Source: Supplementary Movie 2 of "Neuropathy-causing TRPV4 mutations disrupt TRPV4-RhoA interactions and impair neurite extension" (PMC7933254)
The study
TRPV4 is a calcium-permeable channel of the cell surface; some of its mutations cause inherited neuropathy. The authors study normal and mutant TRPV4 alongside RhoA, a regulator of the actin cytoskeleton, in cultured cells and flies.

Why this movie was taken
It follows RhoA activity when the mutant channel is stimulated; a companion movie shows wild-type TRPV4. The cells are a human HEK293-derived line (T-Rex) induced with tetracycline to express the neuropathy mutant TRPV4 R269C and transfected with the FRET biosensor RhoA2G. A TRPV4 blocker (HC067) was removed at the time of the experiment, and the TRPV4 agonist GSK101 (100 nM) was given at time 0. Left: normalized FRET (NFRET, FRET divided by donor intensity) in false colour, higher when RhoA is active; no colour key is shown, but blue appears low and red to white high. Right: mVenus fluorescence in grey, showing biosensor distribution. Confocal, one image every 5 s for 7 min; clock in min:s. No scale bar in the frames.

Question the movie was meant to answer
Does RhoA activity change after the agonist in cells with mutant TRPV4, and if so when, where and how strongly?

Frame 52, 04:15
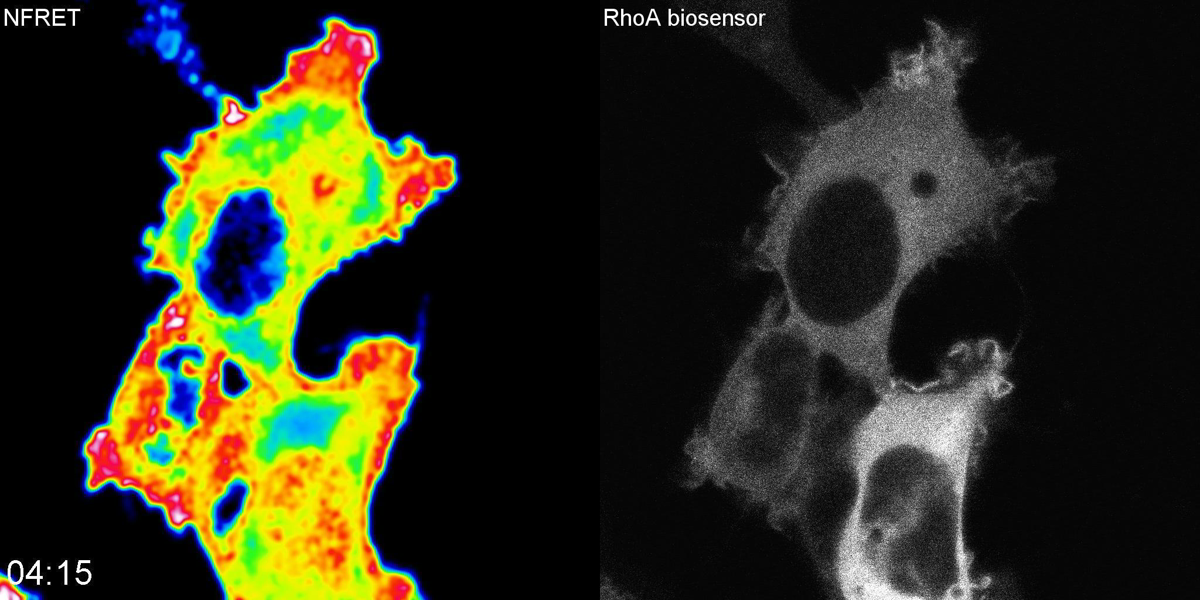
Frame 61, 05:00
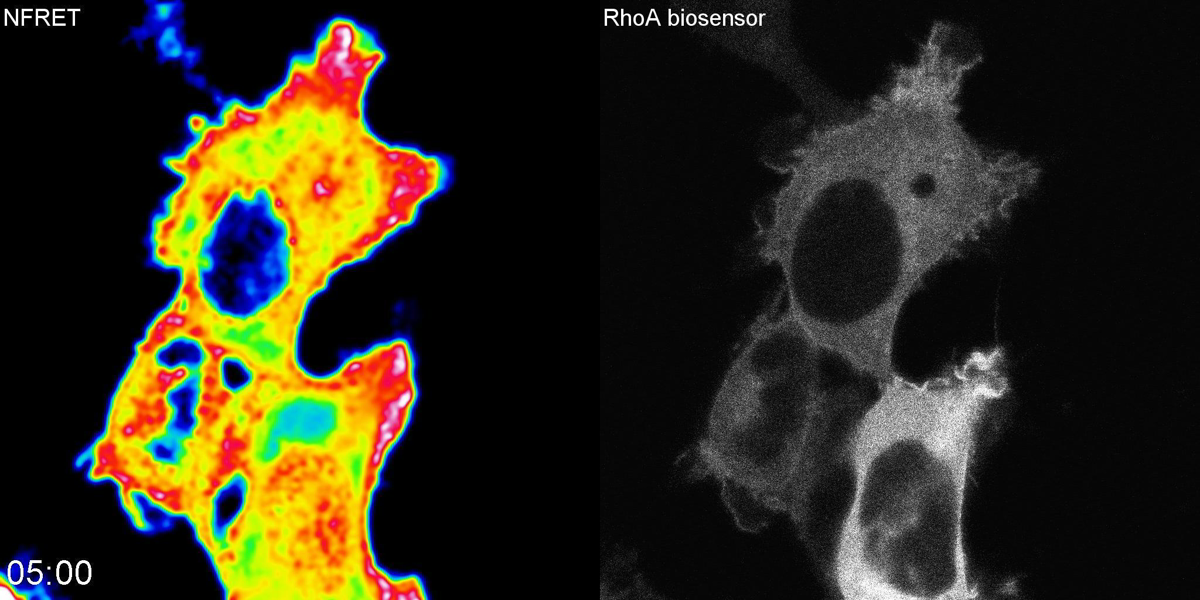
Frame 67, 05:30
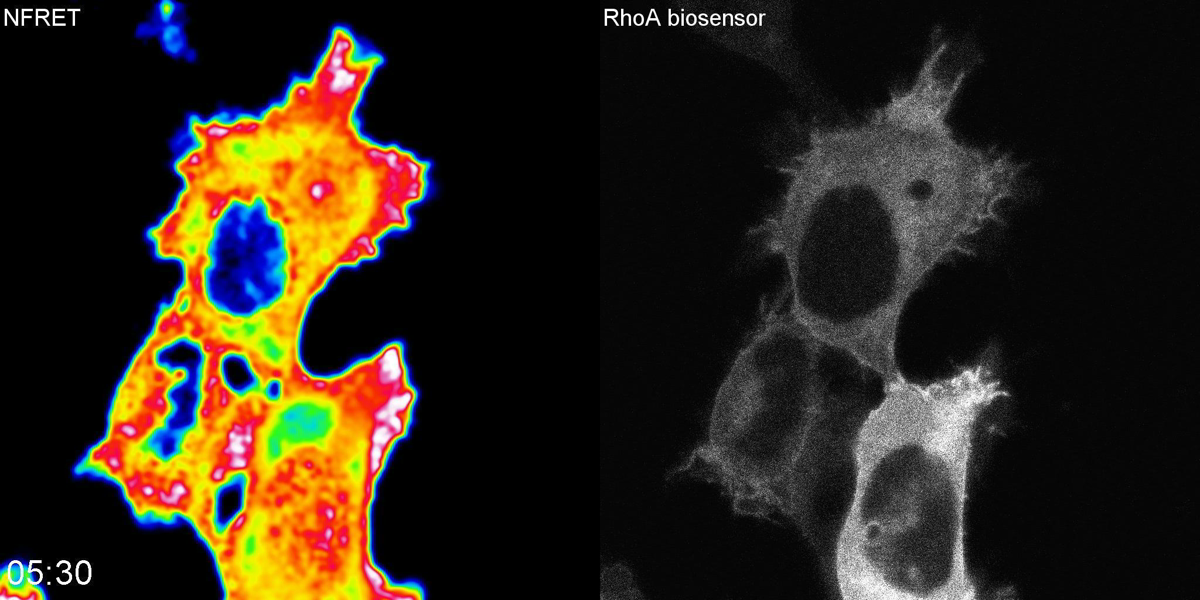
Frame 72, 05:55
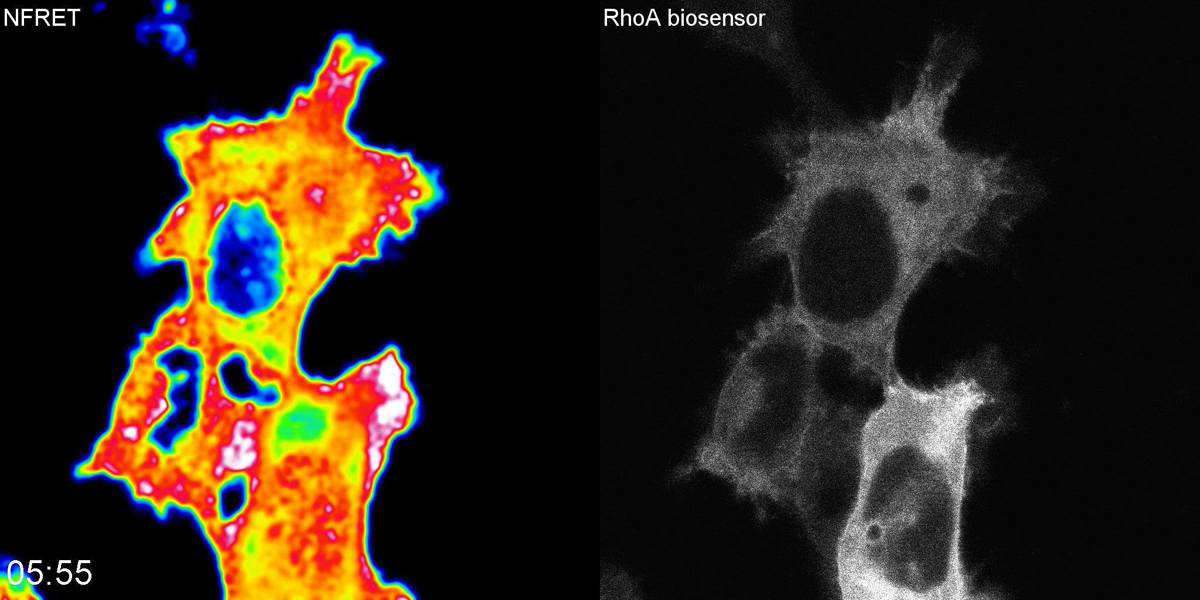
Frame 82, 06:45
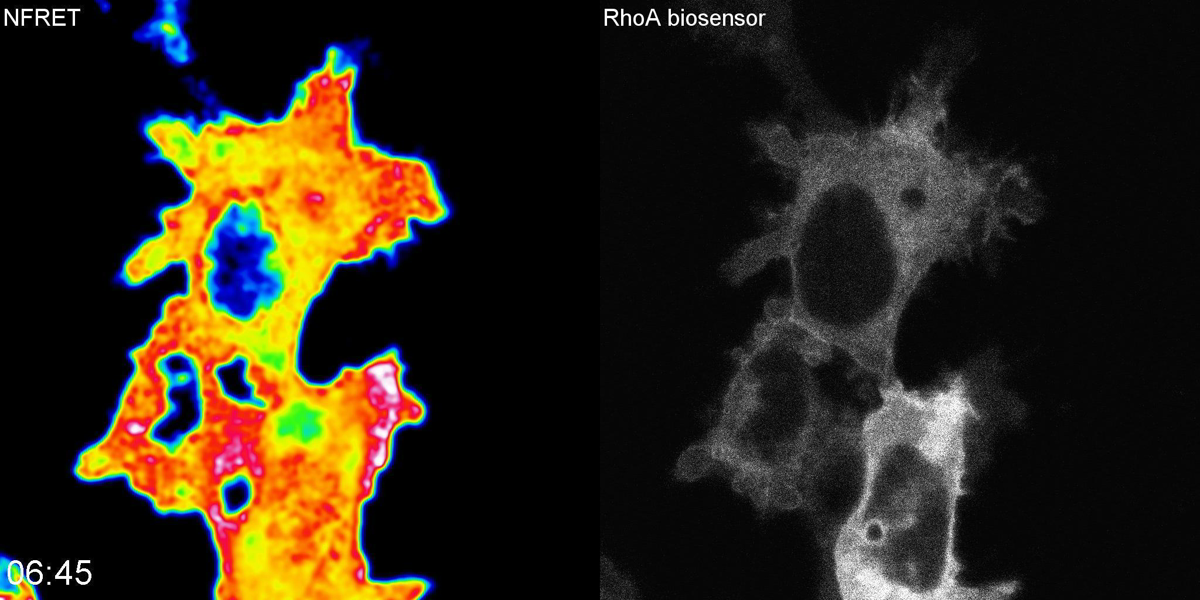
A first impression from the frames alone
Biosensor leaves the cytosol for the cell edge as RhoA turns on. The upper cell's sensor is evenly cytosolic before about 4:40. By 5:30 the cytoplasm beside and below the nucleus is clearly dimmer, the margin and top protrusion stand out, and the weak nuclear signal does not dim with it. NFRET climbs through the body over the same seconds. The redistribution is visible. Release of RhoA from the cytosolic chaperone RhoGDI and loading onto membrane is inference, resting on the known RhoGDI sensitivity of this sensor design. If real, the mutant channel's output includes a change in where RhoA sits, as well as how much is GTP-bound. Thinning of the cell body during contraction is the main rival.

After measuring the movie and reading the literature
RhoA sensor dims inside cells as it activates
In three of six cells examined, opening the TRPV4 channel is followed by a rapid dimming of the RhoA sensor in the cell's interior but not its nucleus as RhoA switches on, which fits RhoA moving onto membranes, although it also happens with the normal channel, was absent or weak in other cells, and could partly reflect the cells changing shape.

RhoA normally waits in the cytosol with its lipid tail covered by RhoGDI and works on membranes (established knowledge). The first reader proposed that this move is visible in a cell with mutant TRPV4. The decisive tests, an inert fluorophore, a membrane marker, z-stacks or a GDI-insensitive sensor, are not in this paper's movies, so translocation can be judged likely at best.

What is seen in the upper cell is clear. Its cytosol fades slowly, then steps down between frames 57 and 61, by 11% below the nucleus and 7% above it, reaching -17% and -7% against the earlier baseline. The nucleus stays at 13.5-14.0. A smooth free edge turns from dimmer than the interior (0.95) to brighter (1.21), then relaxes to 1.08. NFRET climbs over the same frames. The top protrusion was already bright before 4:40, and the rim's own gain is a few percent.

Clear dimming occurs in 3 of 6 cells. In the lower wild-type cell the core drops from 155 to 136 in 25 s as NFRET starts, the nucleus holds, and the thin lamella more than doubles. In wild-type Movie 4 the interior falls 19%, nuclei hold, and LifeAct in the same box rises. The upper wild-type cell dims with a small nuclear loss. The Movie 3 responder loses only about 6% against its neighbour, in one of two boxes. The lower R269C cell here shows no fall near its edge. The rim appears in only 1 of 4 activated cells, and a non-responding cell's edge drifts upward too.

The nucleus is a useful internal control against bleaching, quenching and general loss of light. Shape is harder to exclude: the nuclear section shrinks 11%, membranes fold, LifeAct follows actin, and in Movie 4 LifeAct over the nuclei rises and interior sensor recovers before NFRET falls. I put membrane loading at about 0.55 and shape or focus change as main cause at about 0.35. RhoGDI release is untested. Wild-type cells do it, so it is no output of the mutant as such.

The paper prints these mVenus frames (Fig. 5c) but quantifies only NFRET; I found no mention of redistribution in text, review file or supplement passages. RhoA translocation with RhoGDI release is known, for example after CCK. What remains new is seconds-scale timing after TRPV4 opening in a few cells: a new case of a known kind.

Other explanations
(a) Shape change or focal shift during contraction as the main cause (about 0.35; it probably contributes in any case). For: nuclear section 12,905 to 11,508 px; thresholded cell area 46,000 to 38,000 px; folds and ruffles at margins; rim not general; LifeAct over nuclei rises in Movie 4. Against: it must dim cytosol and spare the nucleus in 3 cells; contraction should thicken the body; LifeAct rises where mVenus falls (but it follows actin and is not inert). (b) Bleaching: explains the slow slope, not a step of about 20 s (under 0.05). (c) pH or chloride quenching: should reach the nucleus (about 0.03). (d) Dilution by swelling: no volume data; nuclear section shrinks (about 0.05). (e) Channel effect of FRET: unlikely; the panel is labelled mVenus and 514 nm excitation is in Methods, but the displayed pairing is not stated. (f) Display artefact: rejected.

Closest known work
Nearest opened: PMC3679036 (keyword passages). CCK moves RhoA from cytosol to the particulate fraction via PKC-alpha and RhoGDI1 release in pancreatic acini. Same: stimulus-driven cytosol-to-membrane move with activation. Differs: fractionation of endogenous RhoA, and not calcium-dependent there (A23187 had no effect on the RhoGDI1-RhoA complex). Also opened: PMC11548655, ionomycin activates a RhoA FRET sensor, and it states active RhoA is at the membrane and inactive RhoA cytosolic; no sensor redistribution in the passages read. PMC6125323, histamine/thrombin raise RhoA FRET at endothelial borders; its probe is mainly at the membrane at rest. PMC10290081, TRPV4-RhoA structures; no live RhoA redistribution in the passages read. Abstracts only: PMC12048676, PMC6910825, PMC6288100, PMC10290124. What is left as new: only the live, seconds-scale timing of a cytosolic sensor loss after TRPV4 opening, in a few cells. Search limited to open-access titles and abstracts.

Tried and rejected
First nucleus segmentation leaked and was discarded; a constrained one replaced it (extra patch on the last frame). Whole-cell edge shells and row-threshold profiles blurred the rim: inconclusive. Movie 3: nucleus/cytosol ratio confounded by the nucleus moving through focus; a fall at frames 58-61 is shared by the non-responding neighbour; responder/neighbour cytosol goes from 0.88 (frames 49-58) to 0.82 (67-76), about -6%, while a second box shows no fall, 101 to 102. First Movie 4 cytosol box drifted off the interior and was dropped. Rim tests without a sustained rise: WT cap 1.26, 1.28, 1.34, 1.36, 1.26, 1.15, 1.24; Movie 3 responder 1.10, 1.15, 1.05, 1.07, 1.04, 1.01, 0.88; lower R269C cell 0.87-0.94. Movie 3 non-responder drifts 0.95 to 1.04 without NFRET rise.

